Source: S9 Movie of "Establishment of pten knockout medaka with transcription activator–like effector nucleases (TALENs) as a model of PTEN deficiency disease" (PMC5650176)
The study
PTEN is a phosphatase that opposes PI3K-AKT signalling. Medaka (Oryzias latipes) has two PTEN genes, ptena and ptenb. The authors mutated both with TALENs, bred double-knockout (dko, ptena-/- ptenb-/-) embryos, and examined their development with and without drugs acting on the PI3K-AKT pathway.

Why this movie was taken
It belongs to the drug tests. It shows one pten dko embryo treated with 2 µM TPCK, described in the paper as an inhibitor of the kinase S6K1, for 90 h beginning at 56 h post fertilization. Eggs were rubbed with waterproof sandpaper before treatment to remove part of the chorion (egg envelope). The view is a single panel of one whole embryo in its rounded envelope, in transmitted light with no fluorescent marker; colours are not reporters. Moving images were captured on a Keyence BZ-9000 microscope. The age at filming, frame interval and scale are not stated for this movie, and no clock or scale bar is visible in the frames checked.

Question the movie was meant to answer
In a dko embryo given TPCK, what can be seen of the blood vessels, and is there any movement of blood?

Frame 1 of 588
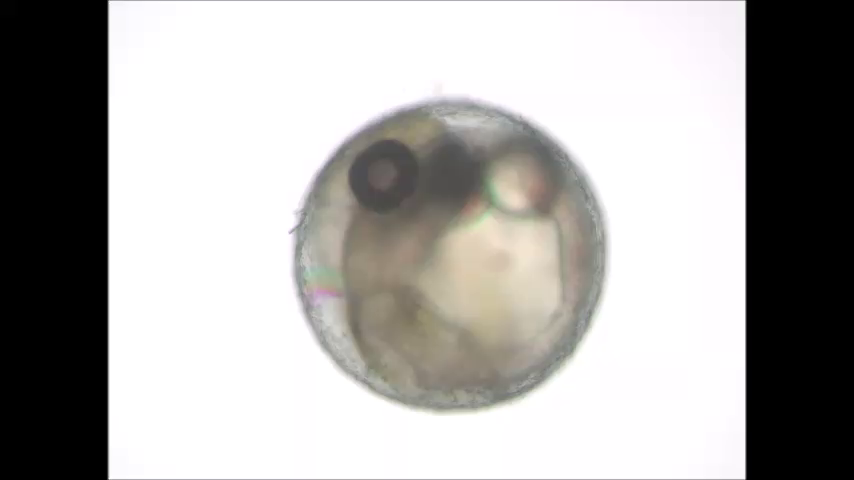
A medaka embryo lies curled over its yolk inside the chorion. Normally, endothelial cells form tubes along the body and over the yolk; the heart, just in front of or beneath the head, pumps blood through the body, and yolk veins return it. PTEN restrains this system's growth signalling by removing the PIP3 made by PI3K. Without either pten gene, PIP3 should accumulate and AKT stay overactive, driving mTORC1 and S6K1. The paper reports disturbed vessel formation in dko embryos; TPCK tests whether damping the pathway near S6K1 lets vessels form and carry blood. TPCK also inhibits some proteases, so a response would not prove S6K1 alone is responsible.

The embryo has reached organ differentiation: one eye has a heavily pigmented retina around a paler lens, and the dark mass beside it is probably the second eye. The translucent yolk fills much of the egg, and the clear sphere near the head is probably an oil droplet. Faintly tinted patches between head and yolk may contain blood, but colour fringing makes this uncertain. I cannot trace a vessel or identify the heart with confidence, and circulation cannot be judged from one still.

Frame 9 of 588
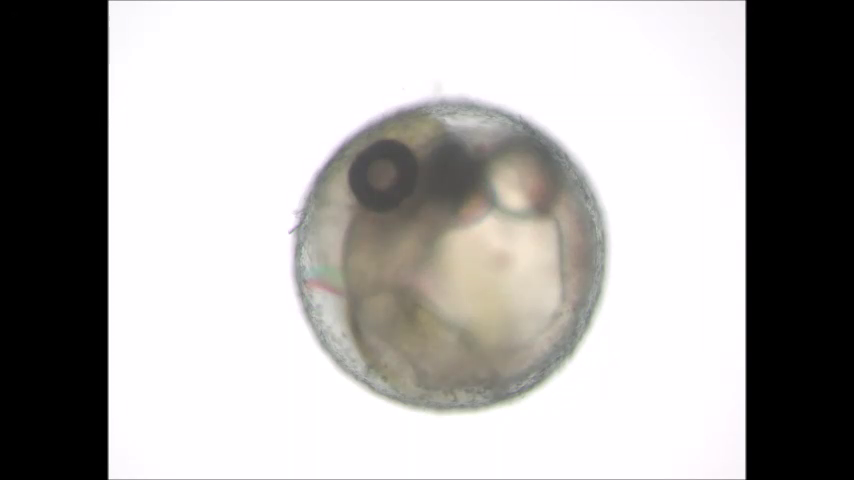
Tissue tucked between the second eye and the oil droplet changes shape while the neighbouring eye, droplet and yolk hold nearly still, so this is local movement rather than the embryo rolling. Its edge against the yolk bulges into a rounded pouch in the one new exposure of this interval, at frame 6; that picture is then held through frame 9, so how long the bulge lasts is unknown. The site suits a heart chamber filling, because the medaka heart lies between yolk and embryo (PMC3936829), but one change of shape is not a beat; a twitch of nearby tissue could also do it.

The camera renews one colour at a time, so a tint on a moving edge reports displacement, not haemoglobin, and the pouch's redness is not evidence for blood. The pinkish area between trunk and yolk changes in the same exposure as a thin flap beside the trunk, so it may also be moving tissue. Repeated filling and emptying would be needed to establish a heartbeat, and transport along a channel to establish circulation.

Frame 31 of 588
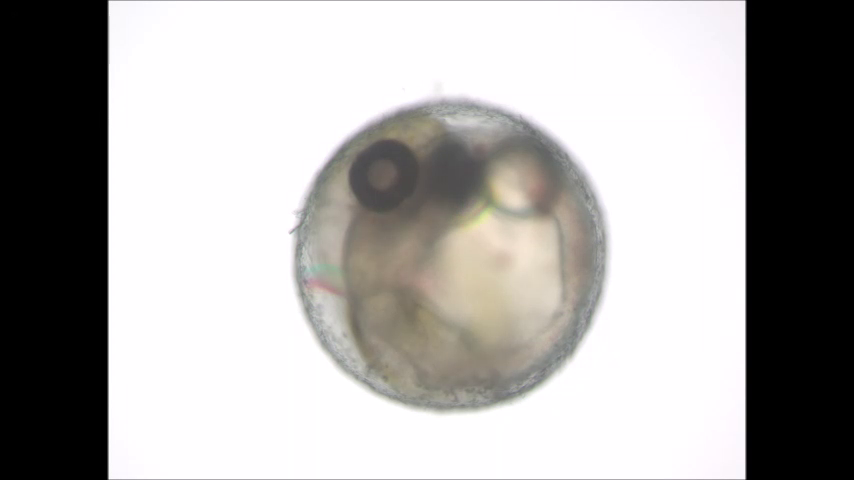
The tissue beneath the head moves back as well as out, which makes a beating heart the more likely explanation. Taking only what is new in each exposure, its wall is partway in at frame 14, fully out against the yolk at 22 and well drawn in at 30. A myocardial wall that relaxes to fill and contracts to empty would do this, and the surrounding embryo stays still, which argues against a whole-body twitch. Exposures about eight frames apart are close to the speed of the movement, so a slow bulge seen across several pictures could be parts of different beats.

A narrow pinkish band curves between the far edge of the yolk and the chorion. Small light and dark grains along it differ from one exposure to the next, while the yolk beside it stays smooth. Blood cells passing along a vessel could cause this, though three exposures are few. The pinkish area between trunk and yolk and the reddish patch by the droplet's far side show no such change.

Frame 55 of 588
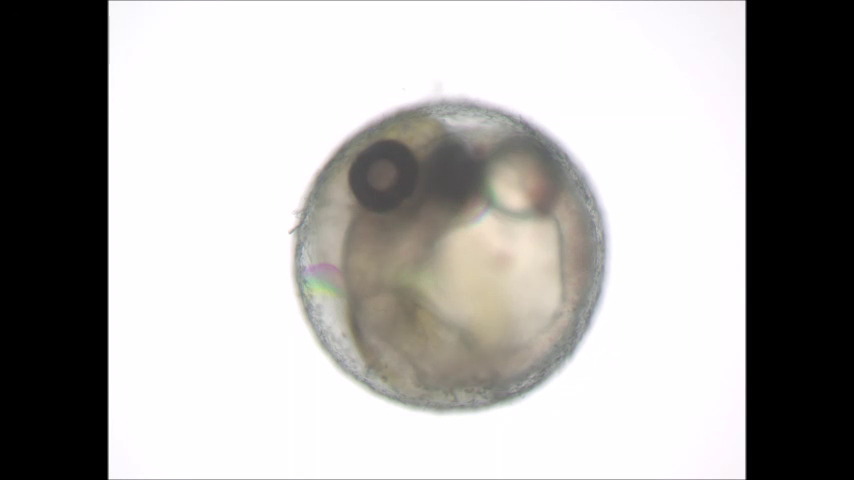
The embryo is probably beating its pectoral fins, which means fin muscle is contracting independently of any sign of blood flow. Behind the head, a thin flap spans the fluid-filled gap between trunk and chorion. Its edge is a narrow slope in the exposures at frames 38 and 46, then a broad arch at 54, while the trunk stays still. A matching fringe across the trunk, over the yolk, changes tint in that same exposure, as paired fins moving together would. Tail or membrane movement is less likely but not excluded. The pinkish area between trunk and yolk is therefore largely a motion fringe, not pooled blood.

The presumed heart wall moves partly out at 38, draws in at 46 and is between the two at 54, so it keeps cycling while the fin is still.

The grains in the band along the far edge of the yolk differ again at each exposure, which strengthens the case for moving blood cells. The patch beside the droplet and the spot over the yolk stay put. Fin movement does not establish circulation, since small embryos can obtain oxygen by diffusion.

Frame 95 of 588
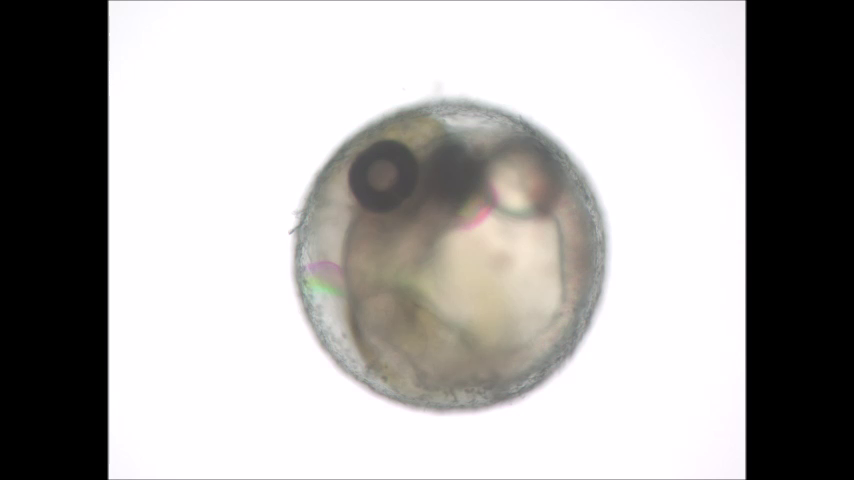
The presumed heart goes through about two cycles, so a beating chamber is now well supported. Its wall beneath the head is out against the yolk at frame 62, partly in at 70, out again at 78, strongly drawn in at 87 and returning outward at 95. The pouch that seems to remain full from 82 to 95 is only the older part of a composite picture. The droplet's near rim darkens whenever the wall is out and brightens when it is in, while its far side stays still, probably because the wall presses on it. Several exposures fall within each beat or two, so single pictures cannot be read as slow filling.

The presumed fin is a slim slope at 62 and 70, arches at 78, and is slim again at 87 and 95. It makes one quick stroke rather than holding an arch.

The reddish patch beside the droplet and the spot over the yolk do not shift with the heart. In the band along the far yolk edge, the cell-sized grains keep changing at every exposure, so blood cells are probably moving there, though I cannot follow one or see a direction.

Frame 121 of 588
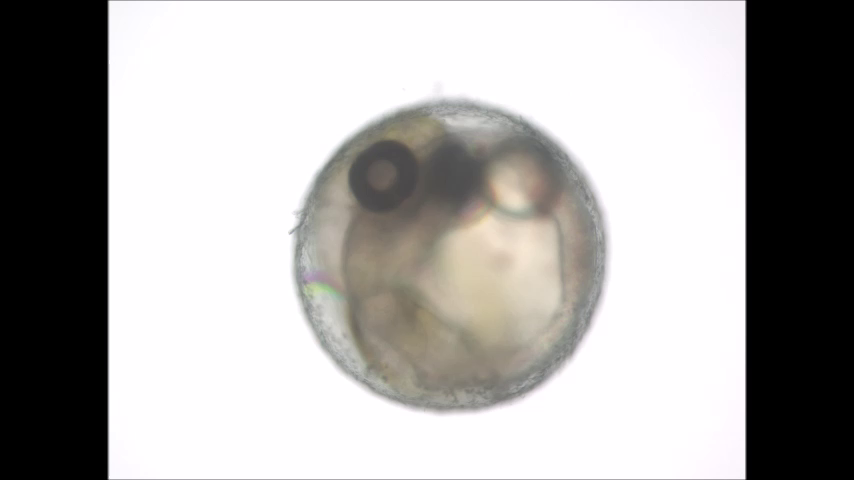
The heart keeps beating without sign of weakening. Its wall is out against the yolk at frame 103, drawn partly in at 111 and fully out at 119. The softer edge fringe in the pictures at 112 and 121 comes from combining exposures of similar wall position, so it does not mean weaker contraction. The droplet's near rim changes in step with the wall, which supports mechanical coupling.

The presumed pectoral fin is slightly raised at 103, then holds a slim slope at 111 and 119, as the fringe over the trunk fades. The paired fins are probably between strokes while the heart continues.

A small reddish spot between the second eye and droplet varies in brightness between exposures. Blood pulsing through a vessel there would do this, but so would tissue rocked by the heart next to it.

The patch beside the droplet and the spot over the yolk stay put. The grains in the band along the far yolk edge are rearranged at each exposure, about twice as strongly as the texture of the neighbouring yolk changes, as blood cells flowing along a vessel would be.

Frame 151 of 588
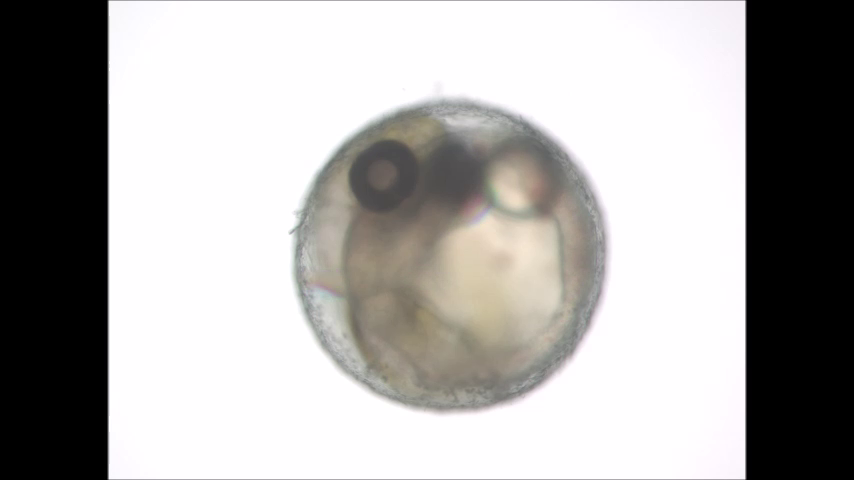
The heart is still cycling, with about two contractions in this interval. Its wall is drawn in at frame 127, out at 135, strongly drawn in at 143 and coming back at 151, as myocardium contracting and relaxing would do. The droplet's near rim brightens with each drawing-in and dims with the bulge, which again fits the wall pressing on it.

The pectoral fins probably make one stroke: the flap behind the head arches broadly at 127 and is back toward its slim slope at 135, 143 and 151. The fringe over the trunk strengthens and disappears with it, which supports a pair of fins driven together. The heart contracts at 143 while the fin lies low, so the stroke does not drive the wall.

The reddish spots and the patch beside the droplet stay put. Along the far edge of the yolk, the curved band flickers clearly with cell-sized grains that change at every exposure, while the yolk on one side and the chorion on the other do not. Blood is therefore probably moving along a vessel there, although exposures are too far apart to give speed or direction.

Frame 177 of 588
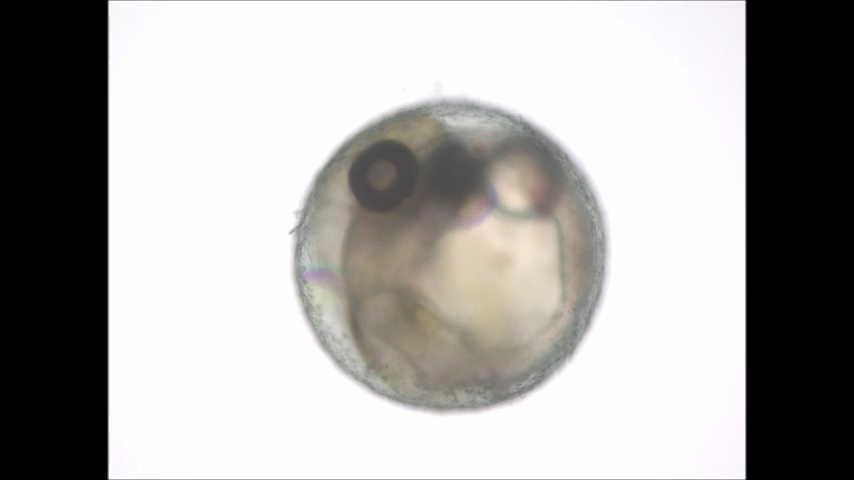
The fin muscles drive strokes that are fast compared with the exposures. The flap behind the head is raised in an arch at frame 159, blurred at 168 as it swings, and partly arched at 176. The two edges visible at 160 belong to successive exposures combined in one picture. A pinkish blush over the trunk strengthens alongside and then fades, which fits the opposite fin moving and argues against blood there.

The heart beats through this. Its wall is out against the yolk at 159, partly drawn in at 168 and fully out at 176, and the droplet's near rim changes with it. A steady beat about every 19 to 20 frames fits the exposures; a faster one is possible because they are so widely spaced.

The reddish patch beside the droplet and the spot over the yolk stay in place. In the band along the far yolk edge the grains change strongly from exposure to exposure, three times as much as the neighbouring yolk. That is what blood cells streaming in a vessel would give, so the heart's pumping now probably has a visible result.

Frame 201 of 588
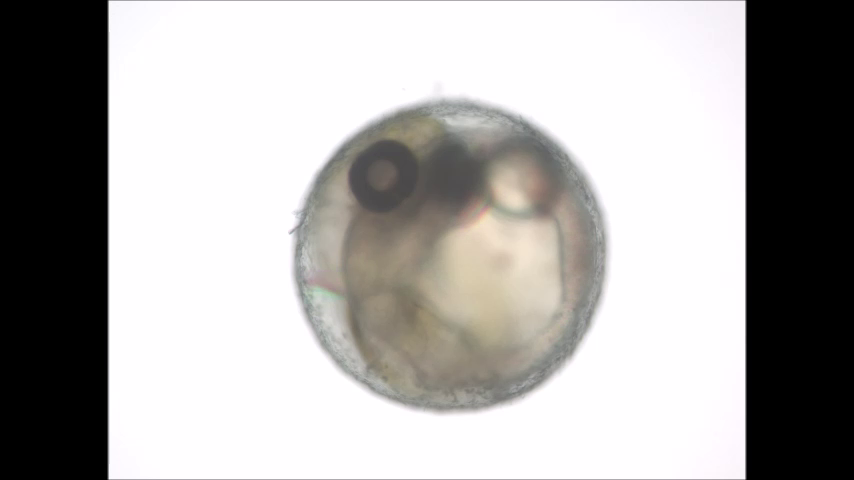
The heart contracts and refills within this interval. Its wall is full against the yolk in the picture held from frame 176 to 183, strongly drawn in at 184, moving out at 192 and midway at 200, as myocardium contracting and then relaxing would do. The droplet's near rim changes alongside it. Frames 177 and 181 are one held image, so their stillness is not rest.

The pectoral fin returns from its arch to a slim slope by 184 and stays low at 192 and 200, while the blush over the trunk changes with it. In larval zebrafish, fin strokes stir the fluid next to the skin and appear to serve respiration through it (PMC4097112), so they could do so here.

The reddish patch beside the droplet and the spot over the yolk neither move nor change density, so any blood in them is not visibly flowing. The band along the far yolk edge differs: its grains rearrange at each exposure, three times as strongly as the yolk's texture changes. Blood cells are probably passing along a vessel at that edge.

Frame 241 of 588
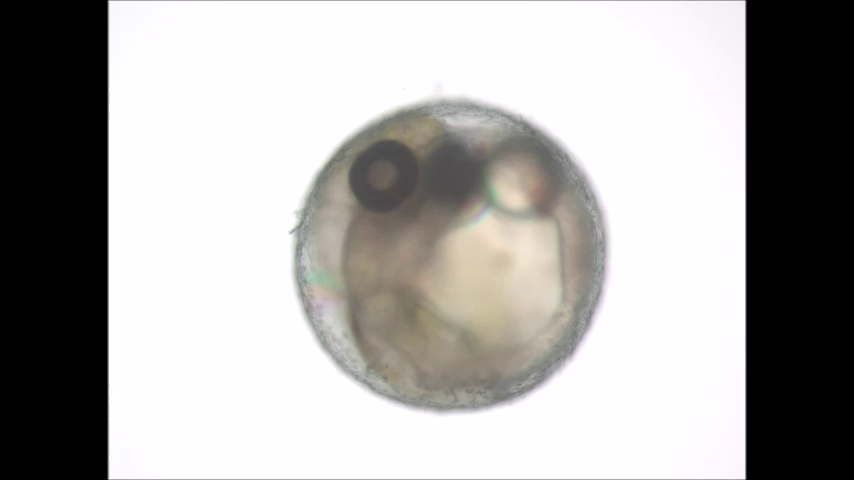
The heart muscle beats about twice here, independently of the fins. Its wall is drawn in at frame 208, out at 216, in at 224, out at 232 and strongly in at 240, a regular alternation, while the fin follows no such rhythm. The fin lies still as a slim slope at 200 and 208 while the wall moves in, which argues against fin strokes jostling the tissue. The droplet's near rim darkens with each outward movement, as though pushed.

The pectoral fin rises into an arch at 216, has swept well past its resting slope by 224, is partway back at 232 and swept away again at 240. This is a larger stroke than before. The pinkish blush over the trunk returns with it, consistent with the paired fin rather than blood arriving.

The reddish patch beside the droplet and the spot over the yolk stay fixed. The grains in the band along the far yolk edge continue to change at every exposure, so blood cells are probably moving along a vessel there while the heart beats.

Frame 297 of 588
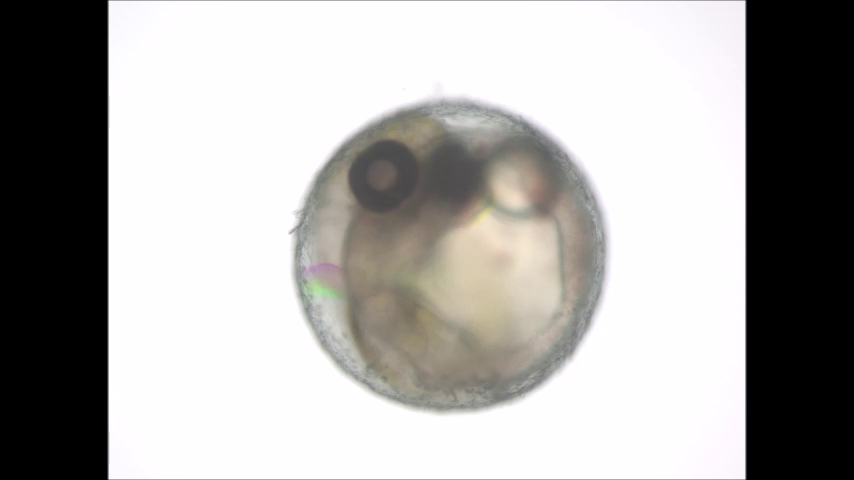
The heart fills and empties about three times in this interval. Its wall is midway at frame 248, out at 257, partly in at 265, fully out at 273, strongly drawn in at 281, moving out at 289 and drawn in again at 297. The steady alternation fits myocardium relaxing and contracting once every 19 to 20 frames. The droplet's near rim follows each change in the opposite sense, again as though the wall presses on it.

The pectoral fin is partly arched at 248, slim at 257 and 265, arched at 273, low at 281 and 289, and arched again at 297, so it makes separate strokes without the heart's regular rhythm. The blush over the trunk changes tint with it, as expected of the paired fin.

The reddish tissue inside the chamber at 269 and 297 tints with wall motion, so it cannot identify blood. The patch beside the droplet and the spot over the yolk stay fixed. The grains in the band along the far yolk edge change strongly at each of the exposures, which supports blood cells flowing in a vessel there.

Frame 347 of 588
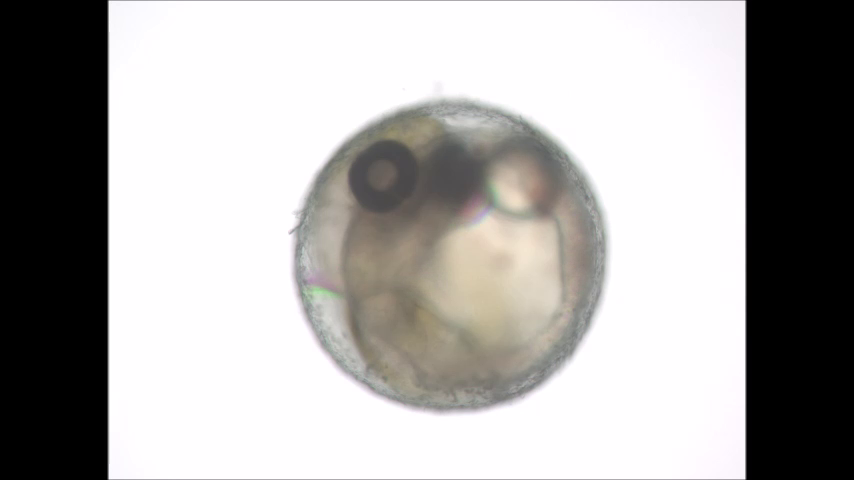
The heart keeps cycling while the visible pectoral fin rests, which is strong evidence that the chamber is driven by its own myocardium. After one picture held from frame 297 to 312, its wall is out against the yolk at 313, in at 321, out at 329, strongly in at 338 and midway at 346. The droplet's near rim darkens and brightens with these movements, again as though the wall pushes it.

The fin is a slim slope in every new exposure from 313 onward; the arch still visible at 314 is left over from an older one. The faint blush over the trunk fades by 321, as expected if the paired fin is also at rest. Fin strokes therefore cannot be what moves the wall here.

The patch beside the droplet and the spot over the yolk remain fixed. The band along the far yolk edge still flickers with cell-sized grains, more than twice as strongly as the yolk beside it. Because the fin is at rest, fin strokes are unlikely to be stirring those grains, which favours blood cells moved by the heart.

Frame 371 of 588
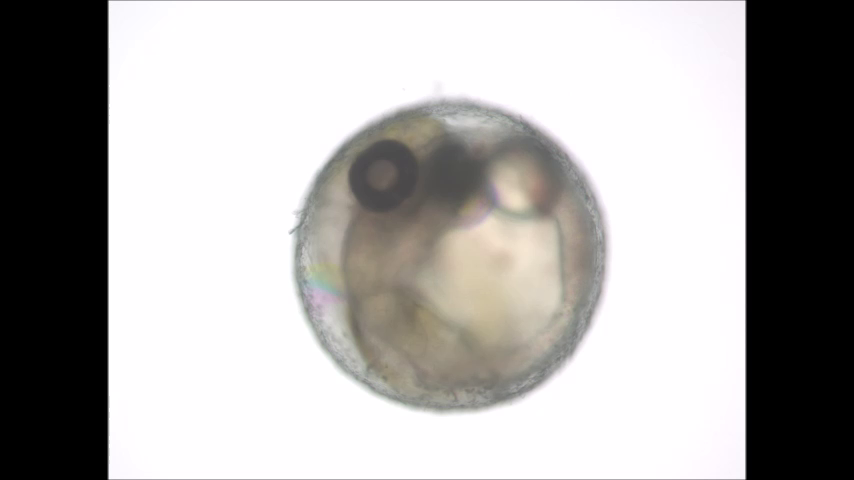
The heart continues its regular beat: the wall is out against the yolk at frame 354, drawn partly in at 362 and fully out at 370. An inward movement therefore does occur between two fillings, although the pictures at 355 to 363, which combine three exposures, look steadily rounded. The droplet's near rim brightens at 362 and darkens at 354 and 370, consistent with the wall pressing on it. The chorion edge also carries a faint fringe at 371, from a very slight shift of the whole egg, much smaller than the wall's movement.

The pectoral fin is a slim slope at 354, rises into an arch at 362 and by 370 has swept beyond its resting slope, a large stroke like a full beat of the fin.

The reddish tissue inside the chamber turns yellowish at 371, so its tint follows wall motion and does not identify blood. The patch beside the droplet and the spot over the yolk stay fixed. The grains along the far yolk edge are rearranged at each exposure, so blood cells are probably still moving in that band.

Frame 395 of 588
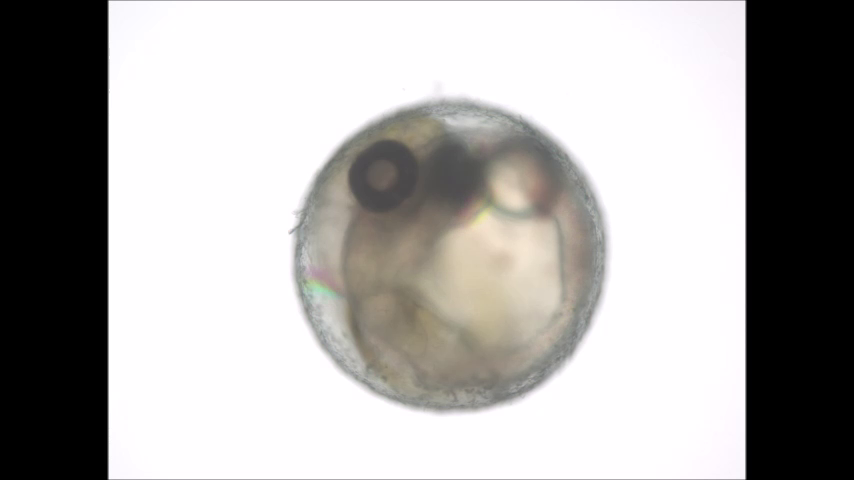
The heart contracts twice in this interval. Its wall is drawn in at frame 378, moves out at 386 and is well drawn in at 394, where it lies straighter against the yolk. The full pouch visible at 379 is left over from the previous filling, because that picture still holds older exposures. The droplet's near rim brightens each time the wall retracts, so a filling chamber probably presses on the droplet and releases it on emptying. The eye and trunk hold still, which favours local myocardial work over a shift of the egg.

The pectoral fin is low at 378 and partly raised at 386 and 394, with no repeated match to the heart, again suggesting independent muscles.

Blood-like tint inside the chamber comes and goes with wall motion, so it is weak evidence. The patch beside the droplet and the spot over the yolk stay put. In the band along the far yolk edge the grains change at every exposure, between two and three times as much as the yolk beside it, so blood cells are probably still moving there.

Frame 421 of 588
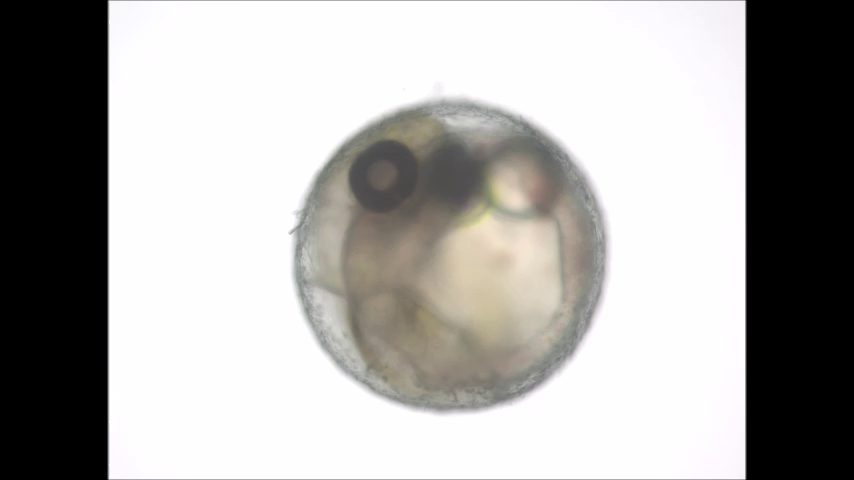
The heart completes a beat while the visible pectoral fin is at rest or between strokes, a clear separation of the two. The wall is drawn in or nearly so at frame 402, out against the yolk at 410 and drawn in again at 419. The pouch seen at 421 belongs to the exposure of 410, still held in the picture; the newest exposure shows a contracted chamber. The droplet's near rim follows the wall. Meanwhile the fin stays a slim slope at 402, 410 and 419 and ends as one thin, plain edge, so its strokes cannot be what moves the heart wall.

The blood-like tint inside the chamber changes with wall position, so it tells nothing about how much blood the chamber holds.

The patch beside the droplet and the spot over the yolk stay fixed. The grains along the far yolk edge are especially distinct at 419, when the whole egg barely shifts, and differ from those before. Blood cells moving along a vessel there explain this better than egg movement or stirring by the fin.

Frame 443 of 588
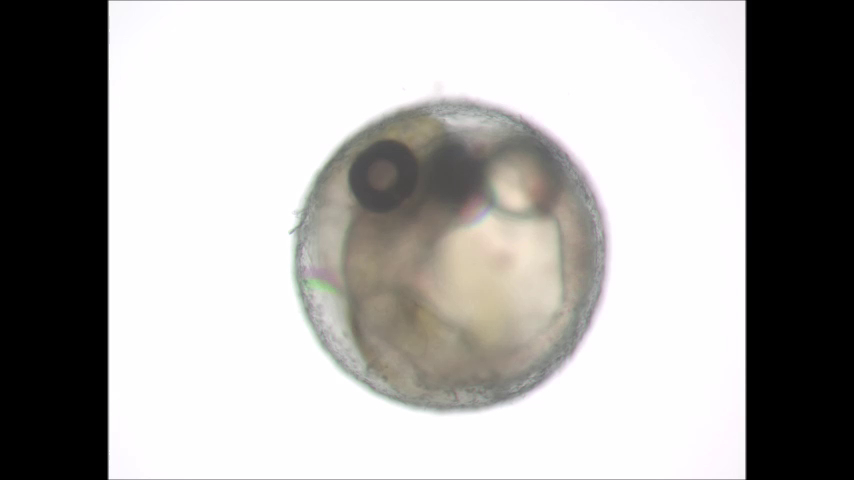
The heart muscle keeps working while the visible pectoral fin rests, and then the fin starts a new stroke. The wall beneath the head is out against the yolk at frame 427, strongly drawn in at 435 and on its way out at 443, so a full contraction occurs although the composite pictures look steadily rounded. The fin stays a thin slope at 427 and 435, then is raised in an arch at 443. The whole egg shifts slightly at 443, which adds opposite tints to the two sides of the chorion, but the fin's wide arch is too large for that alone.

A faint blush between trunk and yolk returns by 432 while the visible fin is still, so the opposite fin may be moving by itself there.

Reddish tint inside the chamber again changes with wall motion and cannot show its blood content. The patch beside the droplet and the spot over the yolk stay fixed. In the band along the far yolk edge the grains differ at each exposure, including those taken while the fin rests, so blood cells are probably still moving there.

